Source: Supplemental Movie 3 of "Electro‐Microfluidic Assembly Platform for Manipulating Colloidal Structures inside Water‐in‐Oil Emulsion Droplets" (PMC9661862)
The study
The authors place water droplets in silicone oil on a glass slide patterned with transparent indium-tin oxide electrodes (two facing rows of overlapping ellipses, about 45 µm gap) under a thin hydrophobic coating. They apply alternating voltage and film what happens to particles suspended inside the droplets. Most of their tests use polystyrene beads; others use silica, metal or living cells.

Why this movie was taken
It tests natural cells in place of artificial particles. The large round object is a water droplet about 580 µm across containing 8 wt% yeast cells (commercial dry yeast, reactivated and washed in deionised water; cells about 5-7 µm), with 60 V peak-to-peak at 300 kHz. Smaller droplets lie in the surrounding oil. Single panel, transmitted-light appearance, viewed along the vertical axis on an inverted microscope, so height shows only indirectly, for example through focus. No fluorescent marker is described. No scale bar, clock or frame interval is given, and the moment the voltage is switched on is not marked.

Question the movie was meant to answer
How, if at all, does the distribution of yeast cells inside the droplet change under the electric field?

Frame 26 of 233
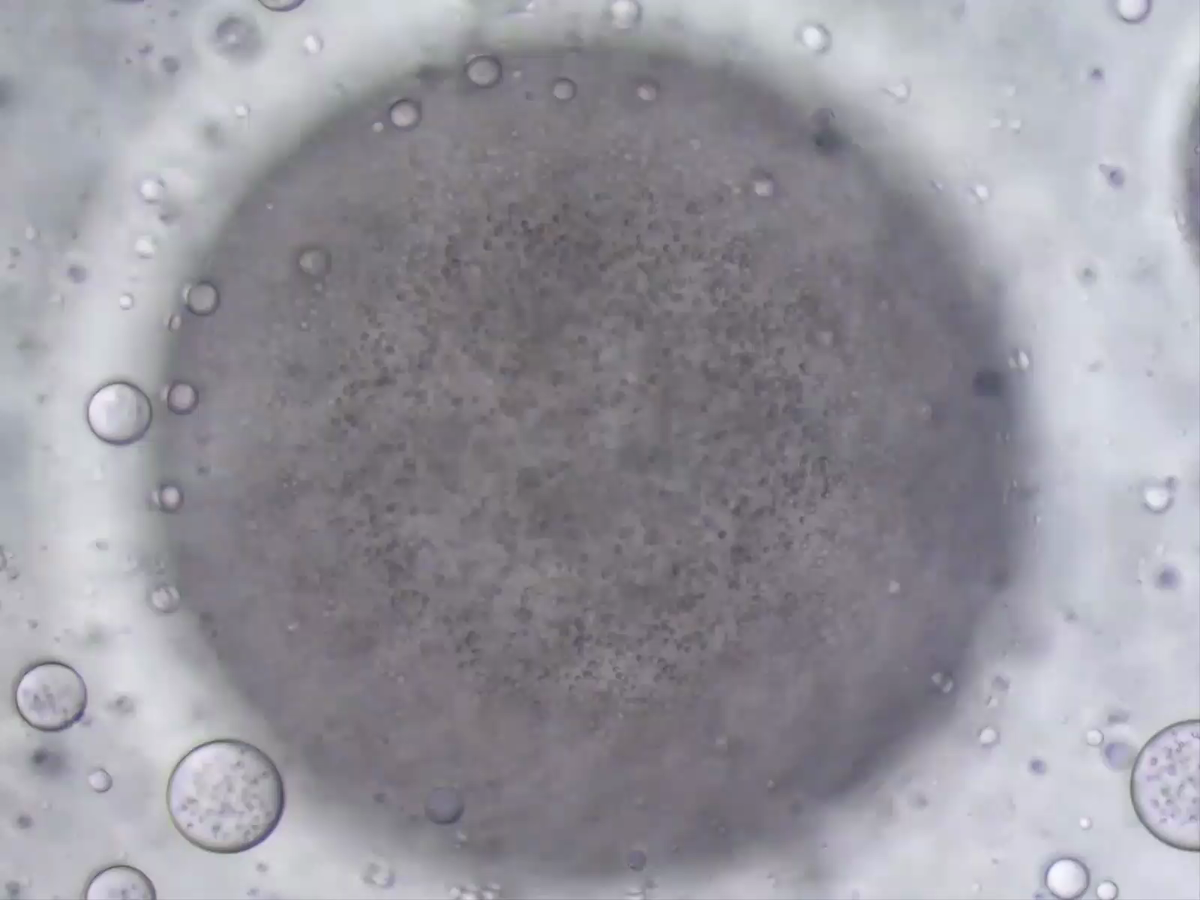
Budding yeast cells fill this water droplet as a crowded suspension. Yeast cannot swim, so gravity, fluid flow, contact with neighbours and electrical forces decide where the cells go. Cells slightly denser than water should settle at a few micrometres per second, while oil confines them behind the droplet's interface. Each cell is a conductive cytoplasm inside a thin insulating membrane and a porous wall. In other work, at hundreds of kilohertz the field partly passes through the membrane of intact cells, so in dilute water they polarise more than the medium and are drawn toward strong field; dead, leaky cells respond differently. The experiment asks whether such dielectrophoresis, or flow driven by the field, can rearrange living cells as it does beads.

At this point the yeast are spread through the droplet without a compact cluster or clear chains. The suspension absorbs and scatters enough light to darken the whole droplet, and the mottling is patchy. Individual cells resolve mainly in a broad central zone, most crisply around its margin; this probably reflects where cells lie in the focal plane, so it is not yet evidence of enrichment. Some neighbouring droplets hold sparse, separate cells. One frame cannot show whether the voltage is on or the cells are moving.

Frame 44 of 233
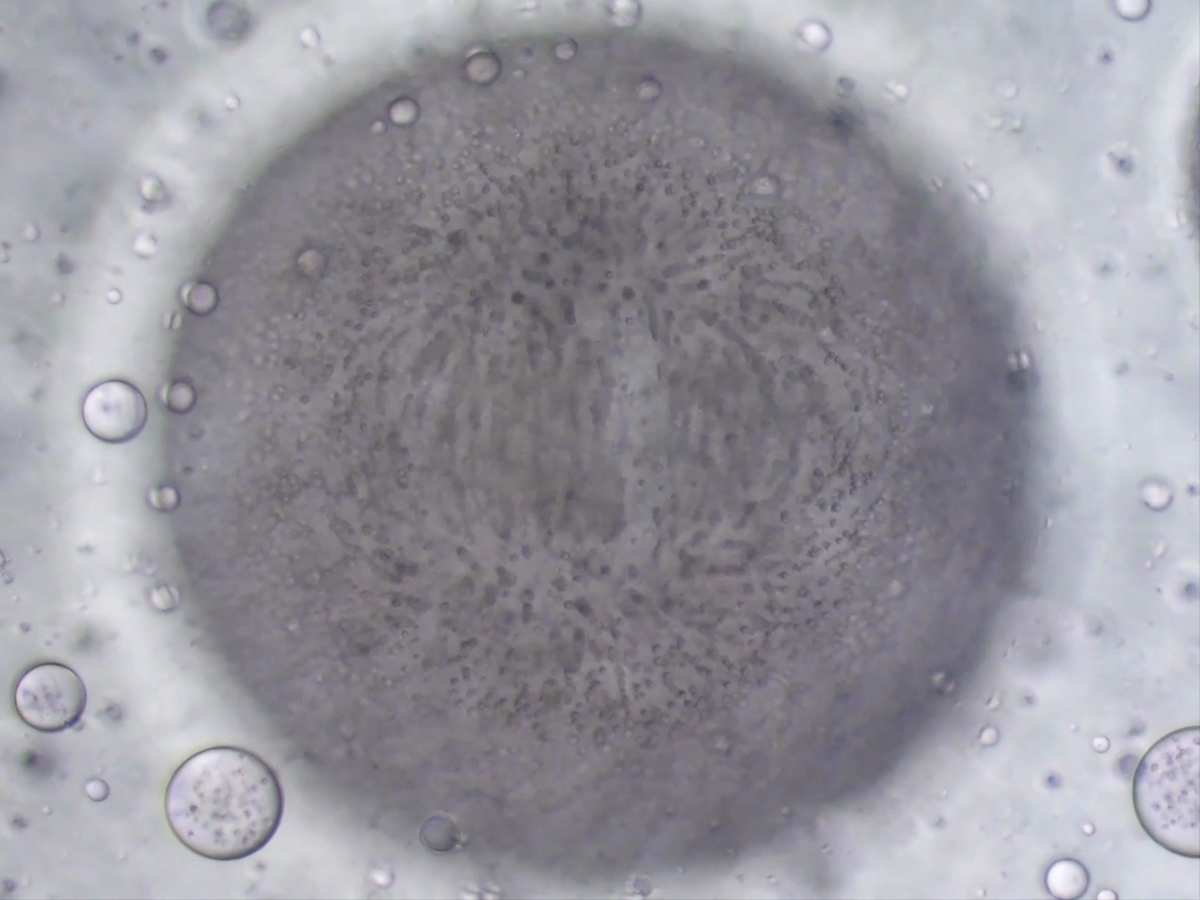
The yeast are no longer randomly spread: they have begun to line up in chains, most likely because the field is now on and polarises each cell. The suspension is almost still until about frame 34, then cells start moving abruptly between frames 35 and 36. Faint alignment follows by frames 37-38, and by frame 44 short rows and streaks run lengthwise through the middle, bow outward on both flanks and fan out at two opposite ends, much like field lines between facing electrodes. This onset suggests voltage was applied around frame 35.

Neighbouring polarised cells attract end to end along the field, so "pearl chains" can form without adhesion or any active response by the yeast. The larger dark spots at the two ends may be chains seen end-on where the field rises over the electrodes.

Cells are not yet being gathered. From frame 36 those around the margin spread outward at roughly 1-2 µm per frame relative to the droplet, slowing by frame 44, while the droplet itself shifts by about 8 µm. Field-driven flow or a change in droplet shape probably carries them, and some streaks could be cells blurred by that motion. A paler lengthwise strip near the middle hints at local depletion.

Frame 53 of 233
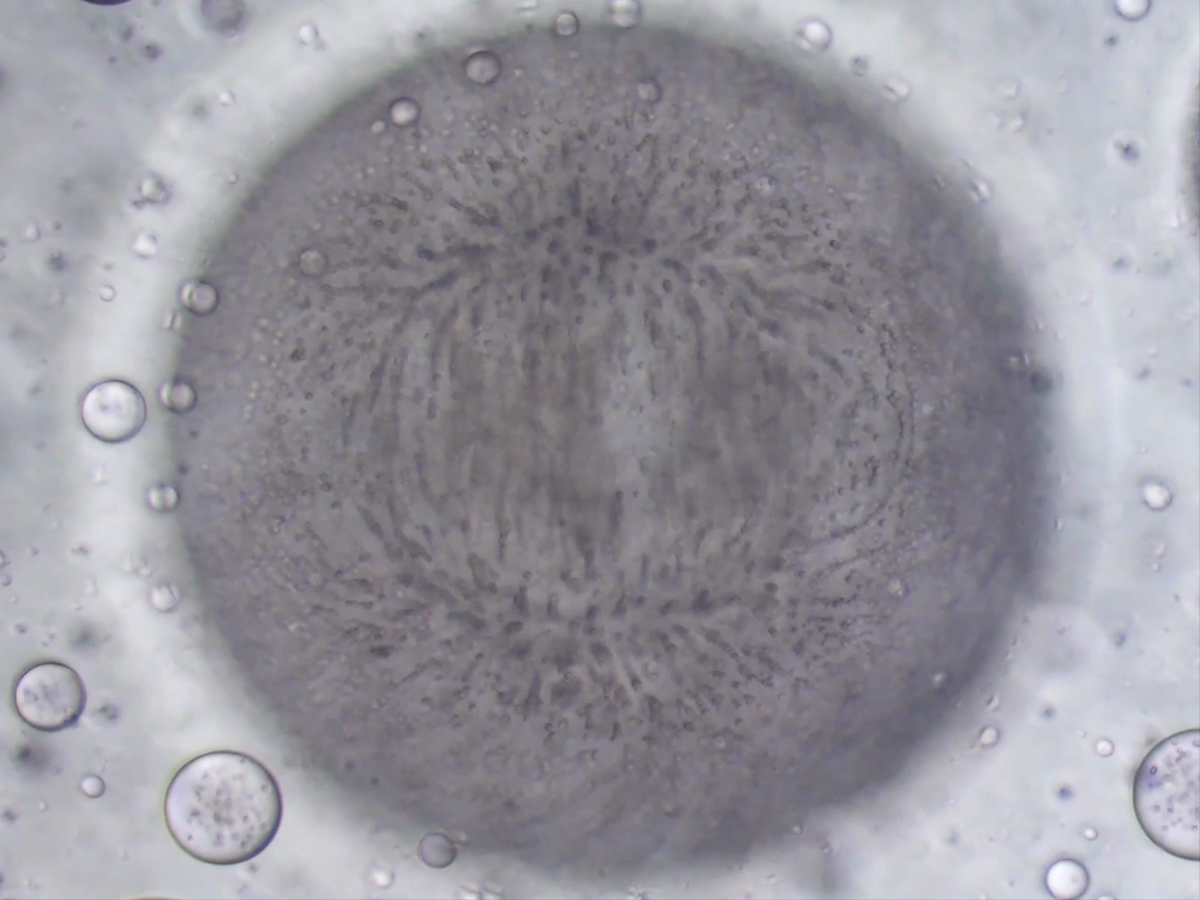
The yeast chains are lengthening as polarised cells keep joining end to end, so many short rows have merged into longer files. On the flank at the right, scattered cells become long, thin arcs from about frames 46-48, and individual cells can still be seen strung in single file at frame 53. Because these arcs persist over several frames, they are real chains; this weakens my earlier motion-blur alternative there, though flow may still carry cells.

At both ends, thicker rows radiate from two dark zones, and the early outward spreading has reversed there. By frames 48-53 cells at both ends move toward the middle at about 0.3-0.7 µm per frame relative to the droplet, and the right flank begins to turn inward too, while the left flank still spreads slightly before coming almost to rest. Collection along the field lines has therefore started. A pull toward the strong field over the gap would do this, and so would an inward flow. The blurred lengthwise streaks between the ends may be chains arching out of focus along the field. The pale central strip remains and no compact cluster has formed: so far the yeast show mainly alignment, with redistribution just beginning.

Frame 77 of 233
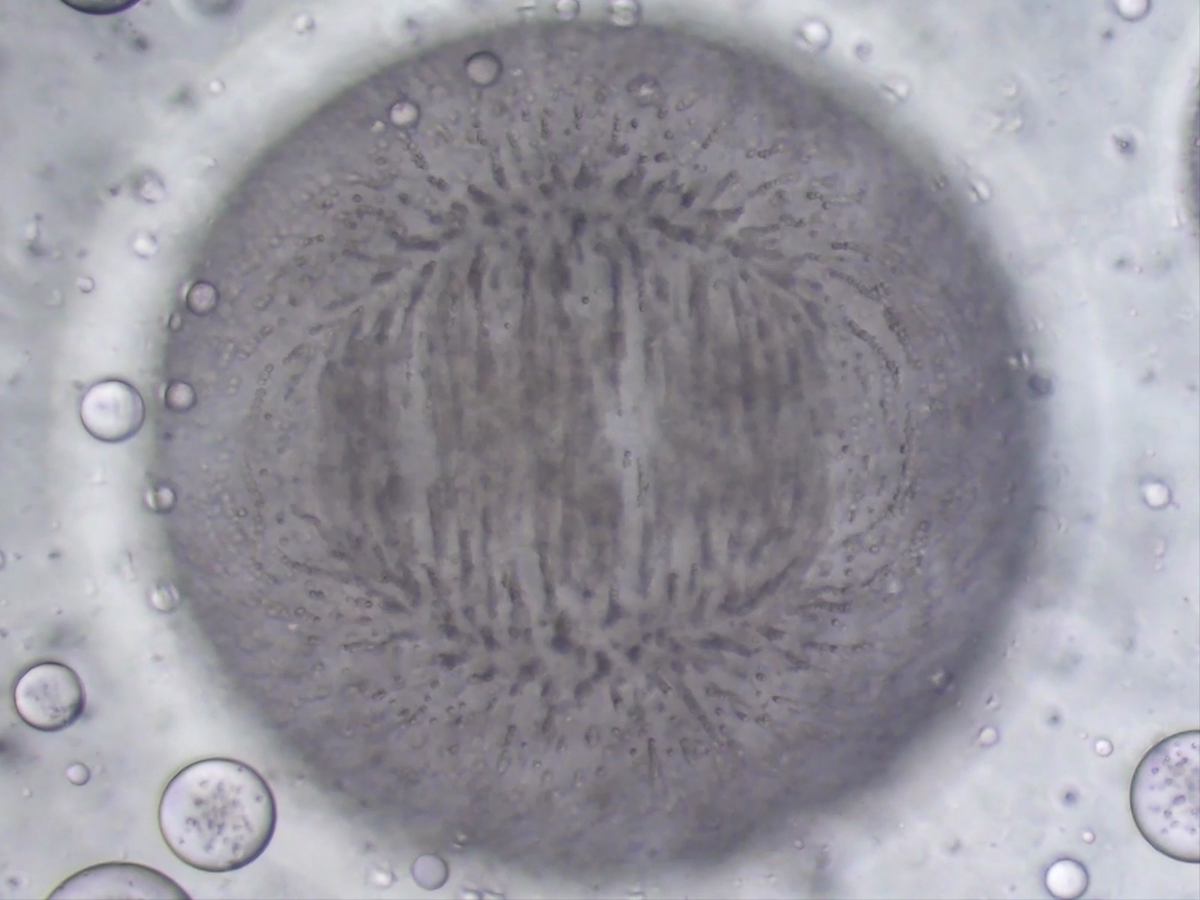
The yeast chains keep building into a stronger array. Alignment in the middle rises through the whole interval without a dip. The lengthwise files do blur around frames 56-64 while separate cells and short fragments sharpen on the left flank, but neighbouring droplets in the oil blur over the same frames and then recover. The focal plane therefore moved to another height and back, showing flank cells not yet joined in long chains, and nothing indicates that chains came apart. By frame 77 thick, nearly parallel bundles span the middle.

The bundles now have clear pale lanes between them. Probably neighbouring chains, offset along their length, attract sideways and merge, leaving depleted water between. The flank on the left has thinned to sparse cells and single-file arcs beside a sharply bounded dense block, so local redistribution now accompanies alignment.

The dark fanned ends lie about 30 µm farther apart than at frame 53, yet the rods in them move inward at roughly 0.6-0.9 µm per frame. So the array probably lengthens because cells arriving from outside queue on its outer side, although upward arching would also alter what is in focus.

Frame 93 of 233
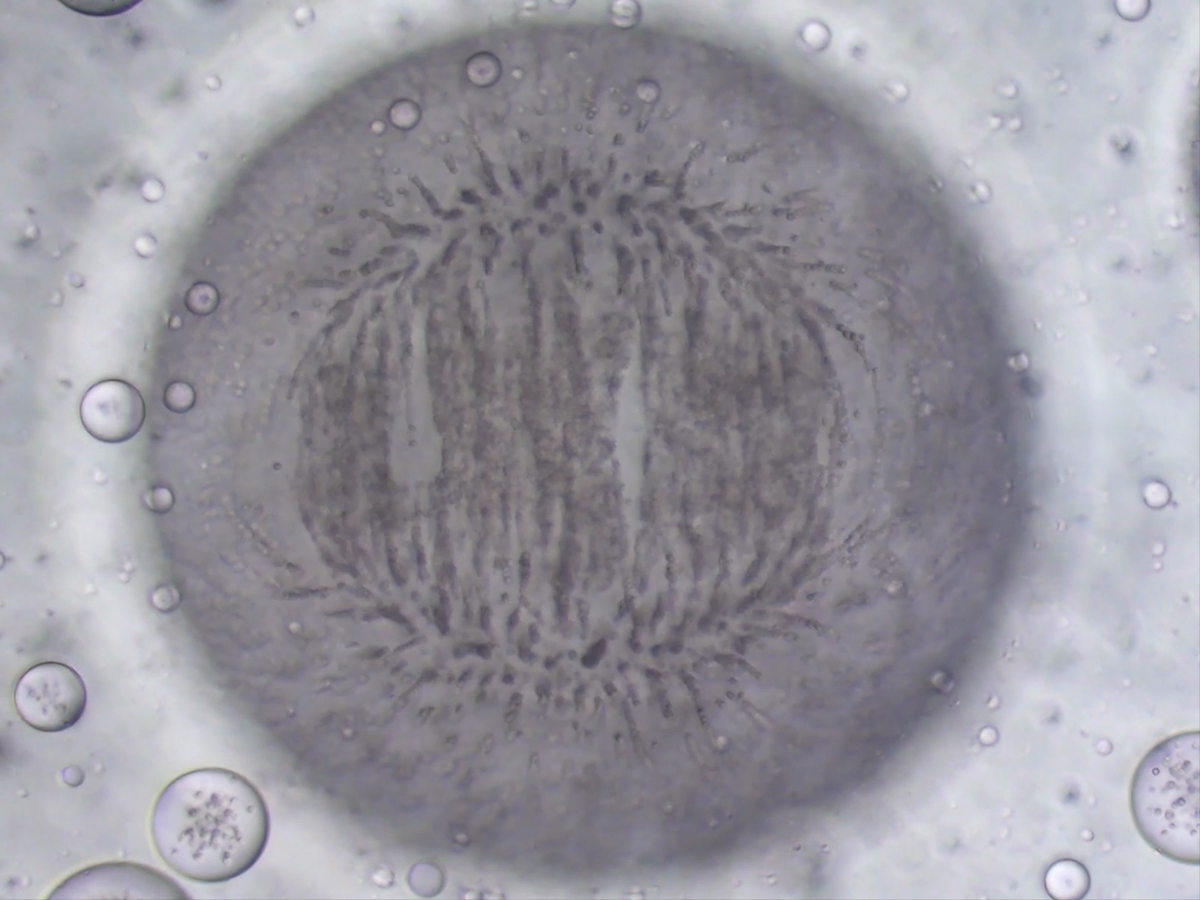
The yeast are consolidating into one array, as polarised cells on the flanks and at the ends are probably drawn into it or joined to its edge chains. Separate cells on the left flank have mostly gone by frames 85-88, apart from a loose string near one end, and the single-file arcs on the right thin out last. Beyond the fanned ends, scattered cells also give way to fewer, thicker rods. Some may simply have left the focal plane, but the block widens slightly as they vanish, which favours capture.

Inside, bundles look crisper and more granular, partly because the focus shifts around frames 81-86, when neighbouring droplets sharpen too. The two main pale lanes do not change together: the left one widens from about 12 to 15 µm while the central one narrows, so water is being moved around between groups and not simply squeezed into both lanes.

The outline of the fanned ends barely moves, but the rods in it keep travelling inward at about 0.7-0.9 µm per frame while others take their place. The array spans about half the droplet, far more than the 45 µm gap, so its chains probably arch over the electrodes, with the short rods being their steeply tilted ends.

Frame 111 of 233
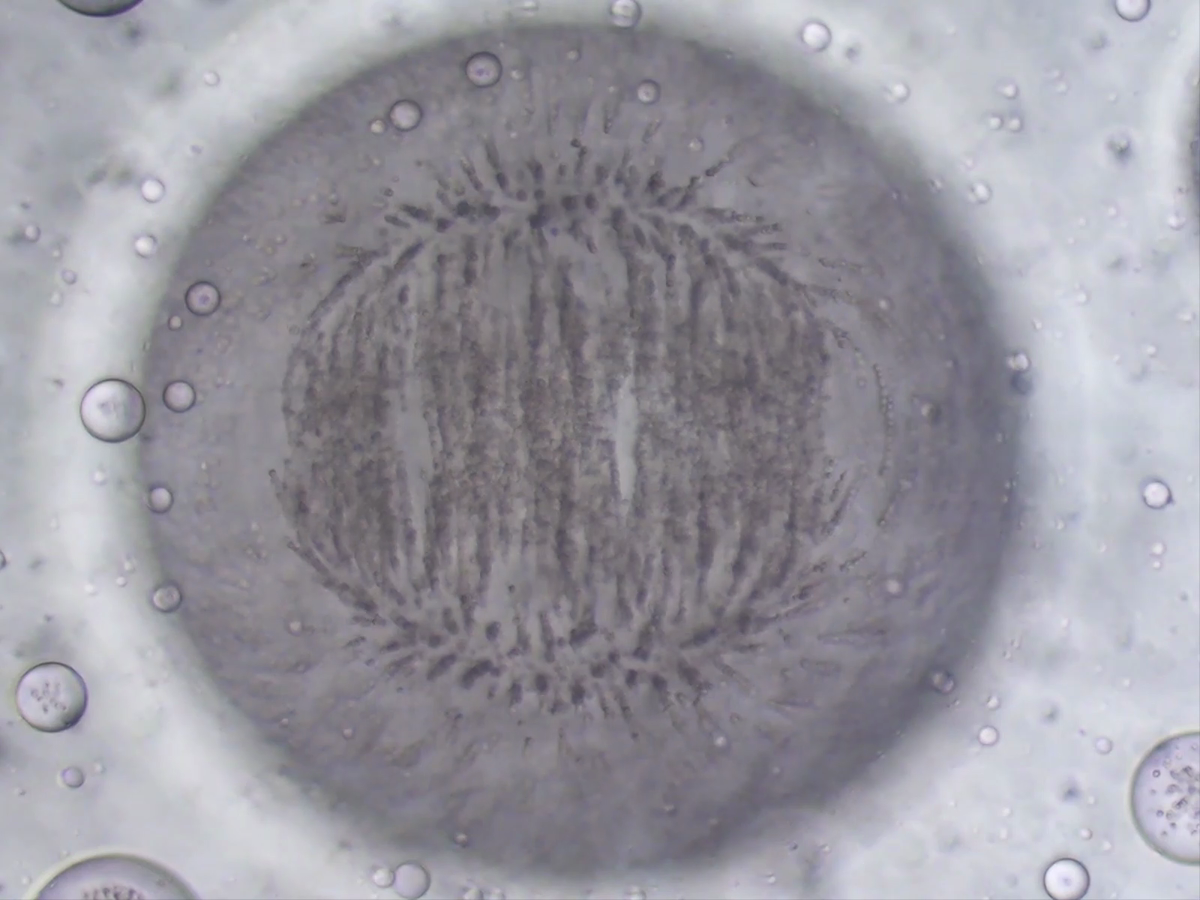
The yeast array is now tightening at its edges and being fed at its ends. On the left flank near one fanned end, a loose string of cells draws together into a thicker, branched chain by frames 99-102. By frame 111 this chain lies curved against the block, direct support for flank cells being captured, not just leaving focus. Chains that meet at an angle probably rotate into the local field and then stick sideways to neighbours. On the opposite flank one beaded arc is still distinct, so capture is incomplete there. At both ends, rods continue to move toward the middle at about 0.6-0.7 µm per frame and new ones appear outside them, while the array keeps nearly the same outline.

Inside, both pale lanes now shrink: the left one narrows and the central one shortens from about 160 to 100 µm. Bundles may be spreading into the gaps or shifting in height, while smaller clear patches persist near the ends.

A small yeast-bearing droplet coalesces with a larger neighbour at frame 95: its cluster of cells appears inside a briefly distorted common outline, and the merged droplet has rounded up by frame 96. The field may have helped. The main array shows no matching disruption.

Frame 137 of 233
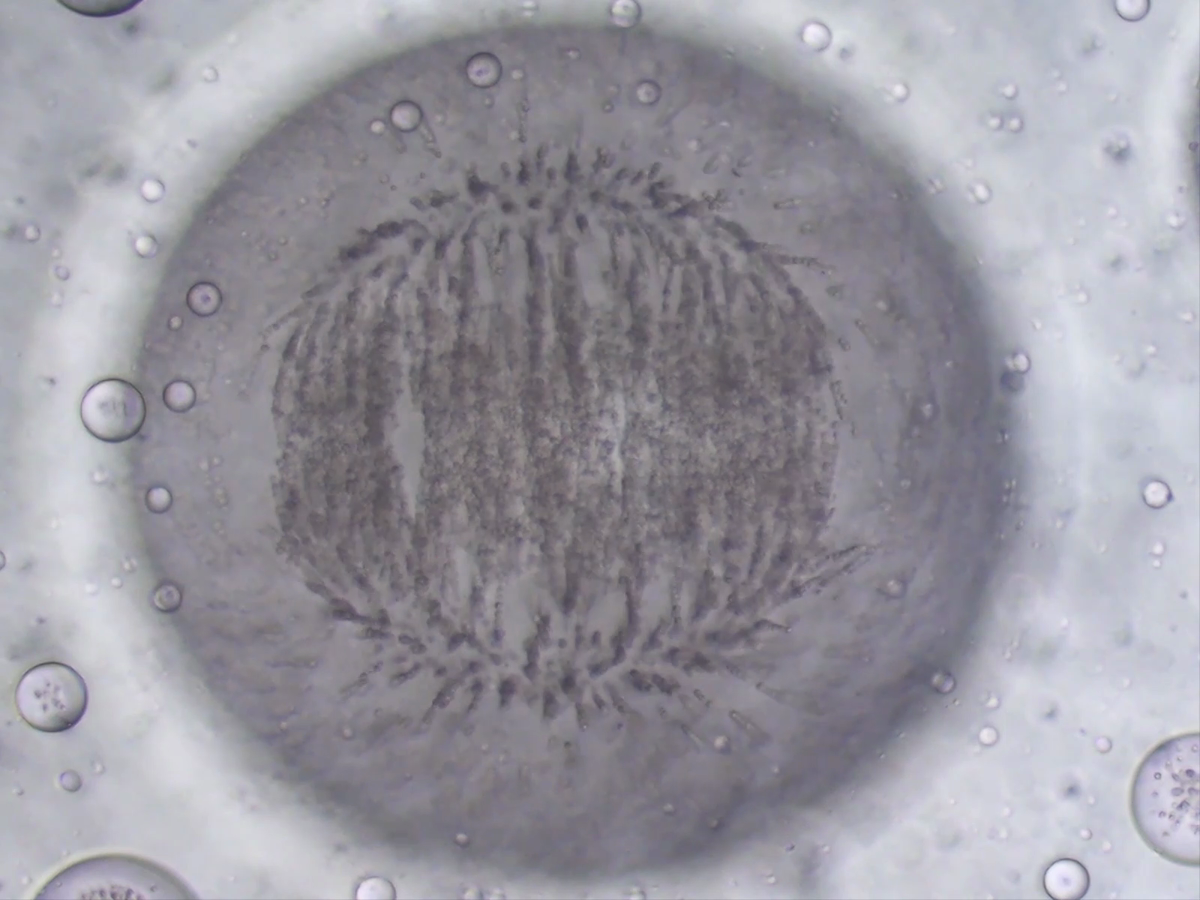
Captured yeast are now packing into a continuous sheet, as neighbouring chains probably shift lengthwise, interlock and merge sideways. The beaded arc left on the right flank at frame 111 moves steadily inward and reaches the edge by about frames 124-127. Behind it a second chain, rooted at the sheet's lower right, swings in and lies against the edge by about frame 134, so by frame 137 only short remnants and an oblique chain at the lower right still stand out. This supports lateral capture there, through attraction between polarised cells, a pull toward stronger field over the gap, or inward flow. The block widens by about 14 µm in all, two or three cells, as expected if it gains chains. Rods at both ends still feed inward, but the rate falls to about 0.3-0.5 µm per frame.

Inside, granular cells fill the central lane almost completely and blur the stripes around it. The lane on the left shrinks much less and survives as a sharply bounded, lens-shaped gap. Their different fates suggest packing defects rather than places where the field excludes cells. Separate bundles and finger-like gaps persist toward both fanned ends, where diverging chains probably pack less easily.

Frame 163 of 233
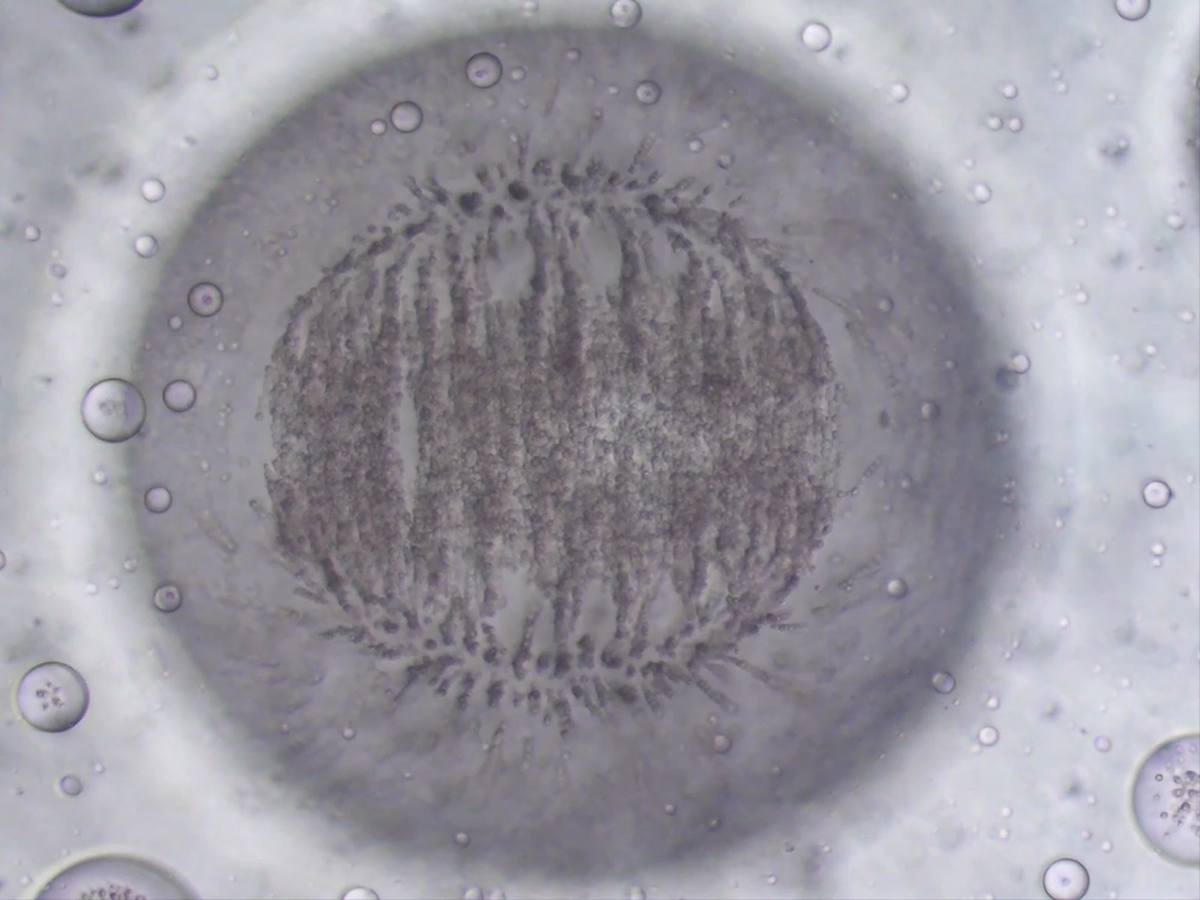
The yeast sheet is still filling its defects and gaining cells at its edges, while its ends sort into separate columns. Individual cells now resolve across most of the middle with no trace of the central lane; part of that clarity comes from a small focus change around frames 140-146. The lens-shaped gap on the left has narrowed without closing, which fits packing defects that heal slowly as chains shift and interlock.

Capture also continues. The oblique chain jutting from the lower right flank folds in or shortens by about frame 150. A beaded string then appears outside the right edge, stands close beside it as a longer arc at frame 156, and by frame 163 a thin, paler fringe lies along the edge where it was. The surrounding water therefore still supplies cells, and a faint string also waits outside the left flank.

At the fanned ends, ragged rods become more compact, more evenly spaced dark spots, most clearly at the lower end, while still creeping inward at about 0.3-0.4 µm per frame. These are probably steep chains seen nearly end-on; side-by-side dipoles repel, which could keep them apart and preserve the rounded clear pockets just inside.

